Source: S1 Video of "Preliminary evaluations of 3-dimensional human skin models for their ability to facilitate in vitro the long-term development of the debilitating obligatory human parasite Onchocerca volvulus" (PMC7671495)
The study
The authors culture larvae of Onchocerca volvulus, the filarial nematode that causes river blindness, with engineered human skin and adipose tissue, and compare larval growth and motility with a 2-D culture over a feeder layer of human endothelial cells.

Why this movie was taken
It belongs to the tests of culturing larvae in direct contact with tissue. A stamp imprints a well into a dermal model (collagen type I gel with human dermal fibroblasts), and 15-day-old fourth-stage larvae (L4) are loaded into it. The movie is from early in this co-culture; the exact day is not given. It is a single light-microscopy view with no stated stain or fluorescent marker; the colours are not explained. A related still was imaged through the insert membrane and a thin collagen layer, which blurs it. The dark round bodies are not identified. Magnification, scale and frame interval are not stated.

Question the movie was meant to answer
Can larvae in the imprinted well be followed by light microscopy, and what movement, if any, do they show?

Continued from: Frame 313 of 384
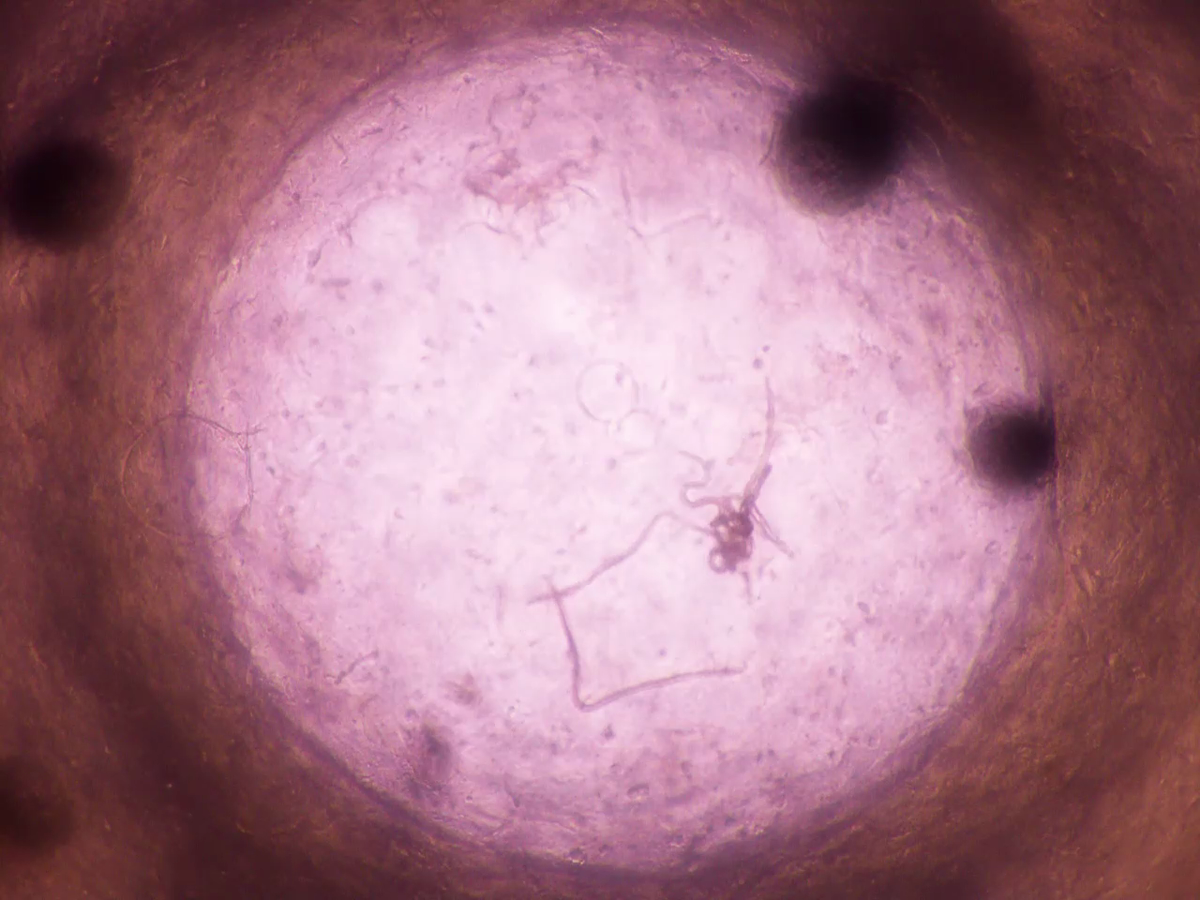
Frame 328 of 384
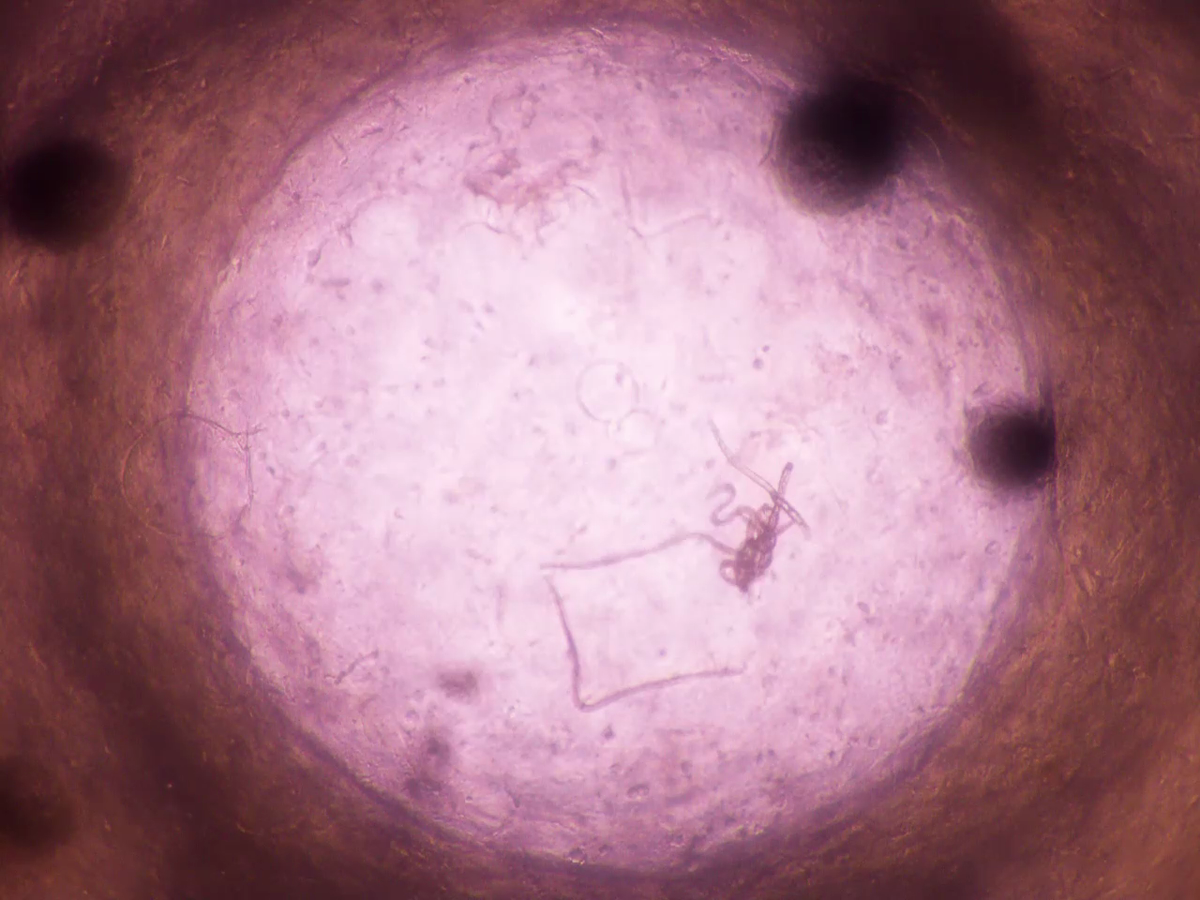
The active tangle turns and lengthens into an oblique coil, then shifts slightly away from the bent larva, so body-wall bending still yields only small displacements. The hooked free end stays lively: its S-bends deepen and its tip curls over into a hook, a shape that needs contraction on opposite sides in neighbouring segments.

The long pale length, nearly still before, swings across the tangle toward the outlying strand, mostly in one quick step, and then comes into sharper focus. The strand meanwhile swings the opposite way, so rigid rotation of the knot cannot explain both. The pale length may be bending actively, or shifting coils may be levering it; its straightness leaves this open.

The strand flattens its arch and its free end lifts clear of the bent larva's short arm, then backs away with the knot. That fits passive towing, though weak activity of its own remains possible. The bent larva keeps its posture, confirming that the two are not attached.

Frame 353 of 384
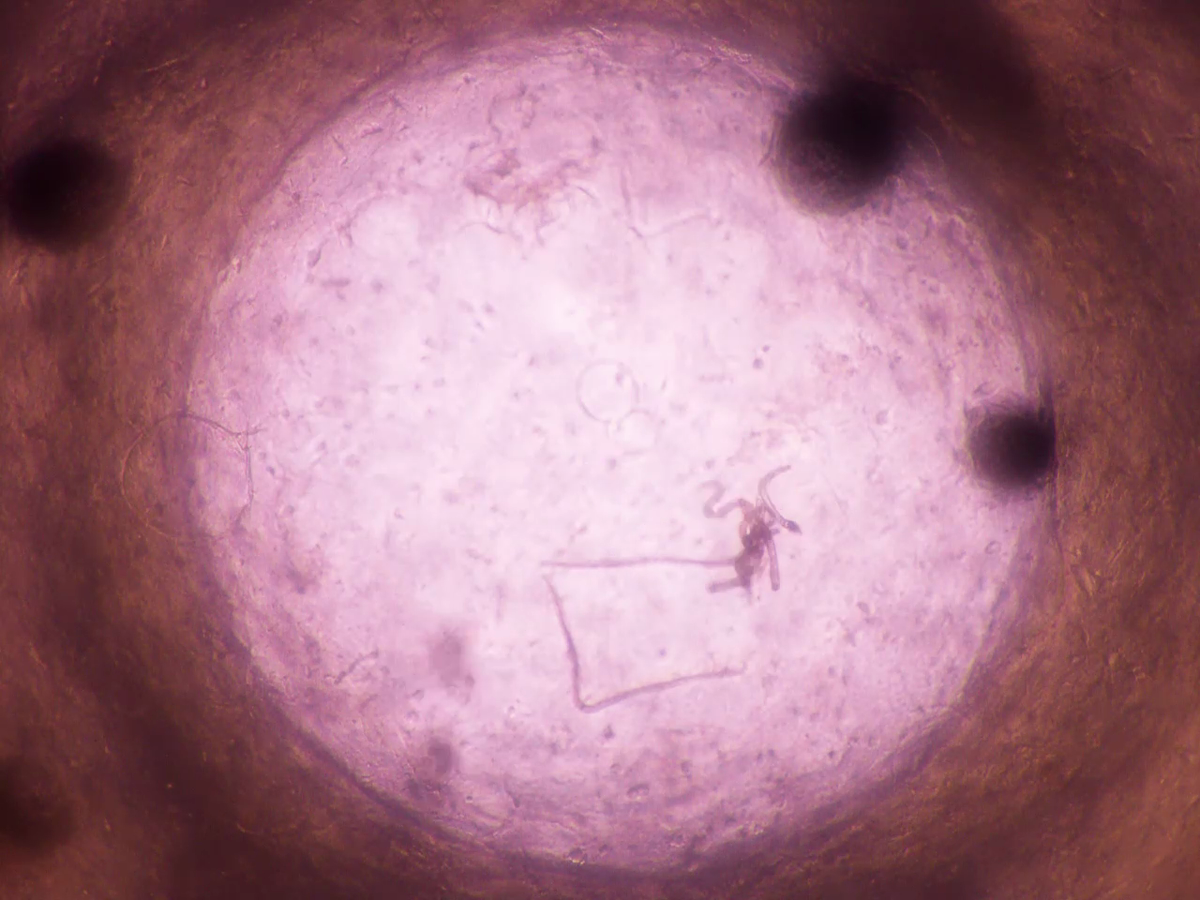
The pale length that stood nearly straight now bends for itself. It bows gradually, then its tip curls over to the far side and it shortens into a hook beside the knot. A bend that builds along an unsupported length while its base stays near the knot is best explained by its own body-wall muscles. It is therefore probably living larva rather than an empty cuticle, which settles most of the doubt I left last time. Some shortening could be tilting out of focus.

The hooked free end keeps reshaping its S-bends, so two parts of the tangle are active at once, in one larva or more. The narrow hairpin near the pale length also folds over and ends pointing down the far side of the knot. A blunt projection appears late on the near side. At the same moment the out-of-focus group near the rim, which has been pushing a lobe into the well, stretches that lobe farther in its largest single change of the movie. Larvae there are probably as active as those in the tangle.

The strand straightens while its free end stays beside the unmoving bent larva, as expected if the knot merely swings its attached end. The tangle as a whole hardly travels.

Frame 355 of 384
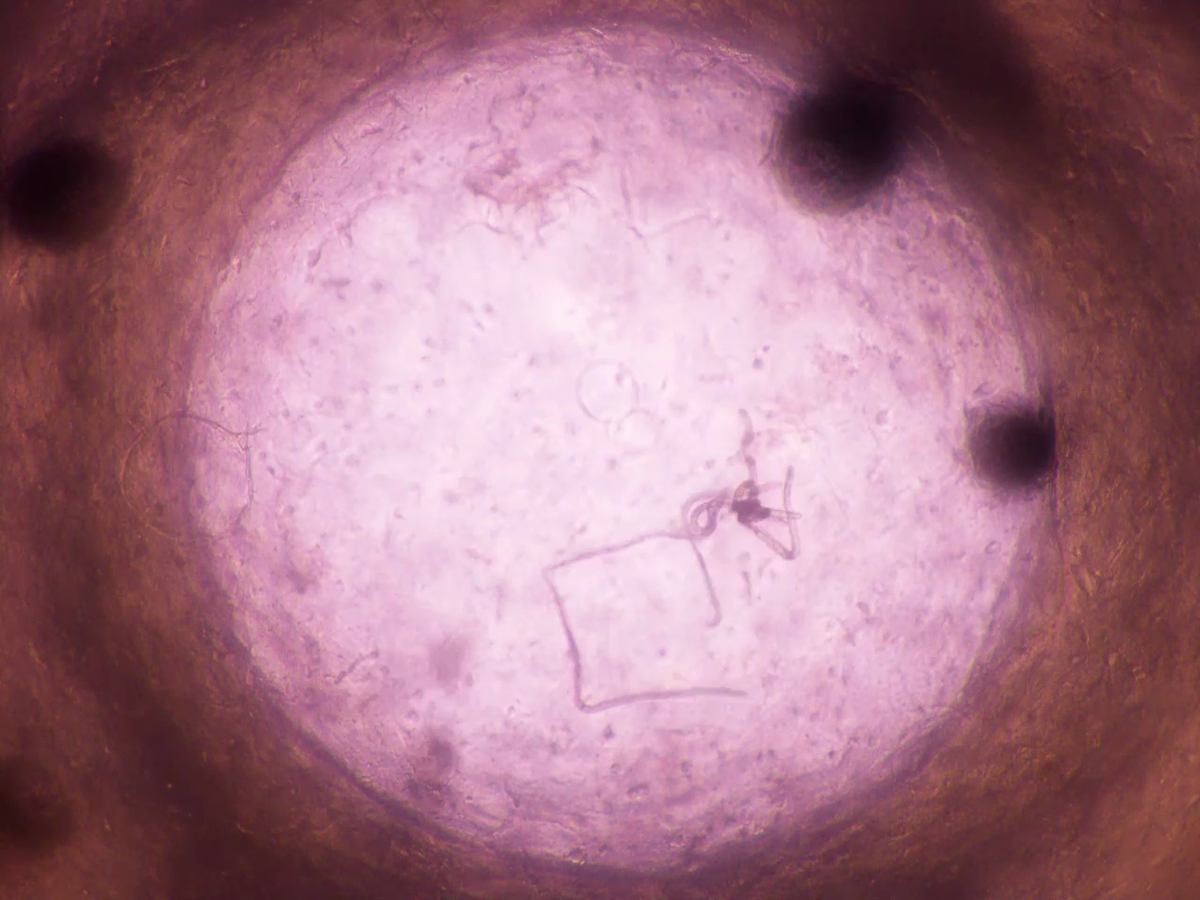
The active tangle unfolds into open loops and outstretched ends, a redistribution of body length that fits continued body-wall bending in one or more living larvae. The upright knot draws back from the bent larva's long arm, uncovering the stationary short piece. A wide hairpin opens on its far side, and double coils curl beside the strand. This is the largest change between two successive recorded images in the movie, a burst of activity or a longer gap between images, so I cannot judge its speed or trace the pale length through it.

A slender length with a hooked tip now hangs from the strand's knot end. It may be a larva's free end pulled from the coil, or the strand's own hidden continuation, which would make the strand a sharply bent larva too.

The strand bows as its knot end shifts, but its free end stays at the bent larva's short arm, so it mostly pivots. The bent larva's elbow hardly shifts while its long arm straightens and its tip dips by about two body widths, its largest single movement. There is no visible contact, and the tangle changes most at the same moment: weak contraction, or fluid stirred by the tangle.

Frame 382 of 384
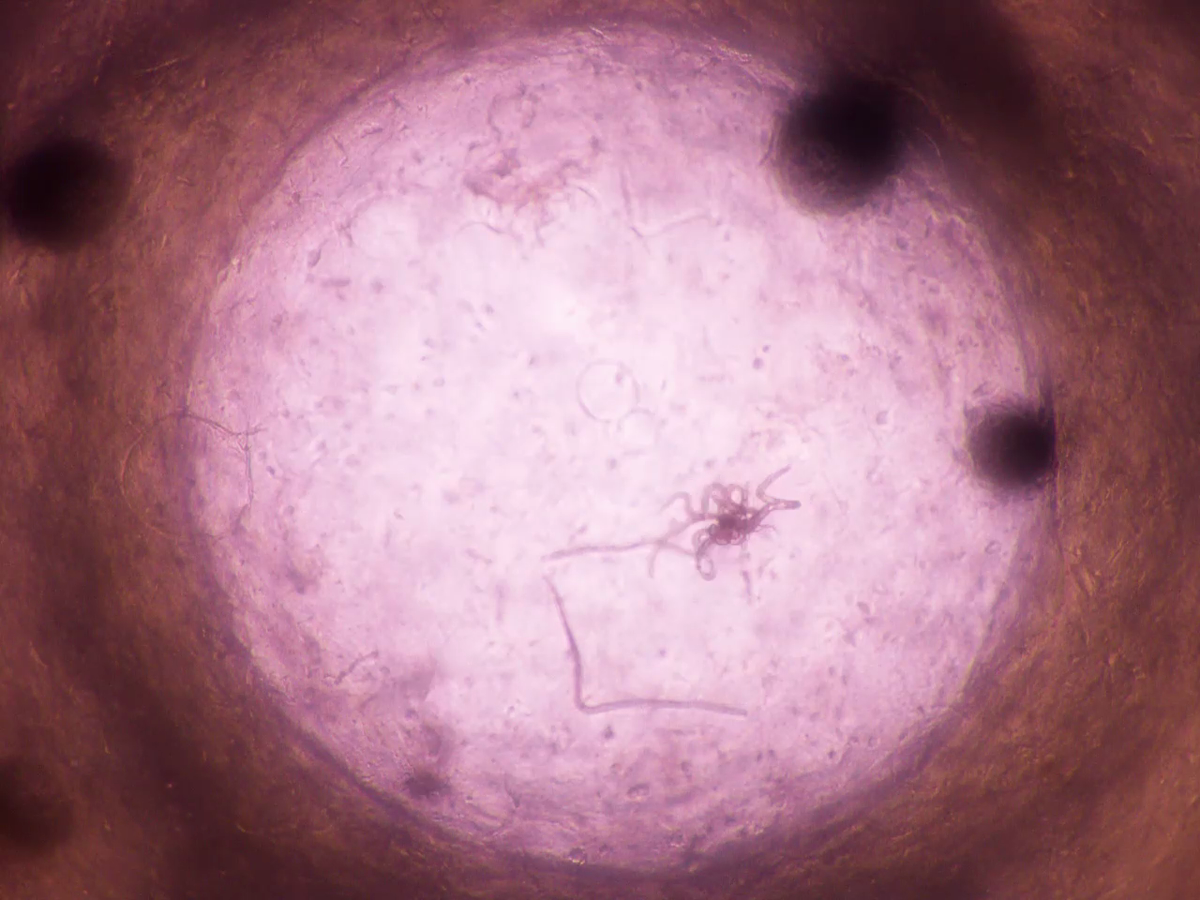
The active tangle draws its outstretched lengths back into a compact cluster of short loops, probably by body-wall bending. The projection at the top coils into tight waves that join a row of loops, while the wide hairpin on the far side narrows. The hanging length straightens, swings across the outlying strand and is steadily withdrawn to a small hook. Its base arches back into the knot separately from the strand, so my suggestion that it might be the strand's hidden continuation now looks wrong.

The strand flattens and its free end lifts clear of the bent larva, which keeps its sharp bend. That larva's long arm dips, mostly early, and then stays almost still while the tangle keeps moving. The blurred group near the rim changes shape rather than drifting with the arm, and it is probably made of moving larvae, so it cannot serve as a tracer of flow. Weak contraction and stirred fluid therefore remain equally open.

With the movie almost over, at least one larva is still vigorously motile, yet the tangle remains in the well with little net travel and no visible entry into the collagen wall.

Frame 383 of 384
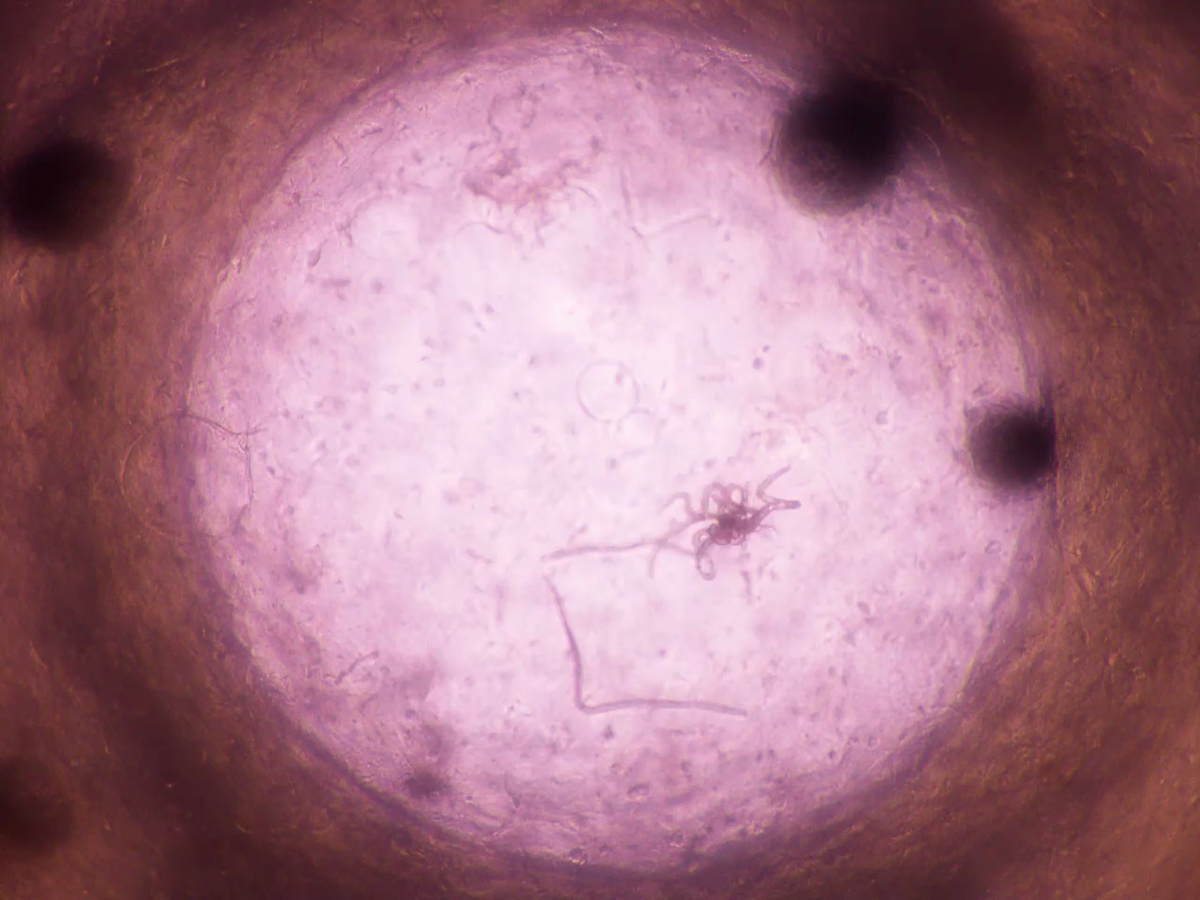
Nothing can be learned about movement over this step, because the frame repeats the recorded image before it: the tangle keeps its compact cluster of short loops, the withdrawn hook stays beside the outlying strand, and the sharply bent larva holds its posture. The active larva has not been shown to stop; its body-wall muscles were still reshaping the tangle in the last images that differed.

The fine curved threads at the well rim have not moved since the start, unlike the blurred group lying near them, so they are probably matrix fibres, shed cuticle or inactive worms. The collagen wall likewise shows no sign of entry. The picture therefore stands: at least one larva bends vigorously within the tangle, with little net travel, and a second group near the rim is probably active too. The viability of the strand and the sharply bent larva remains unresolved.

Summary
Fourth-stage *Onchocerca volvulus* larvae move by contracting longitudinal body-wall muscles against a pressurised body cavity; bends carry them forward only if they push on fluid, matrix or neighbours. Throughout the movie (timed by frame number, since the interval is unstated; each recorded image is held for three frames), at least one larva in a central tangle bends vigorously. The tangle blocks as much light as four or five lengths of the bent larva beside it, so it probably holds several. It reaches and withdraws in frames 1–108, and unfolds and shifts sideways, towing an attached strand, by frames 136–181. It gathers and tightens by frame 228, then repeatedly fans out and re-coils. S-bends and a curling pale length in frames 313–353 show localised contraction, possibly in more than one larva. The tangle is farthest from its start around frame 253, about 0.4 of the bent larva's length, and ends about 0.3 away. Near the rim, a blurred group, probably more larvae out of focus, reshapes throughout, most strongly around frames 196–214 and 346–355. The bent larva's elbow slips only about a body width while its long arm swings. No larva visibly enters the collagen.

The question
The movie answers this partly. It clearly shows that larvae in the imprinted well can be seen by light microscopy and that at least one is motile: reaching and folding (frames 46–65), S-bends (313–328) and progressive curling (328–353) are hard to explain passively. Movement is mostly coiling and thrashing in place, with small, partly reversed shifts of the tangle. Individual larvae cannot be followed reliably, because bodies overlap, lie at different depths and change a lot between recorded images, so I cannot count the active ones; the group near the rim is too blurred to resolve. The viability of the strand and the bent larva is unresolved; the strand's pale interior does not mark it as a cuticle, since motile larvae in the study's adipose-tissue movie look similar. Without a time scale or control, speed and any effect of tissue contact cannot be judged.

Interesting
1. Motility differs sharply between neighbours: the tangle churns while the bent larva holds its sharp bend. This could reflect differences in viability, development or attachment. The contrast is clear, its cause is not. Single larvae could be tracked, prodded or warmed, then given a viability stain.

2. The bent larva's long arm swings about 24° toward the tangle (frames 1 to about 190), then back past its starting position by frame 364, with its largest single step at frame 355, when the tangle also changes most. Overall, though, its steps do not clearly follow those of the tangle or the rim group. Weak muscle and stirred fluid both remain possible. Tracer beads and a killed larva beside an active tangle would separate these, and focal sections would show whether the elbow is attached.

3. The tangle persists and hauls the strand without dispersing. Long, slender worms entangle readily (PMC10523214), so this may be purely mechanical, or larvae may favour contact; pulls in different directions may also cancel and keep the tangle in place. The towing is fairly certain, the rest is a guess. Larvae could be loaded singly or in groups, live or killed, and scored for clumping, travel and gel entry.

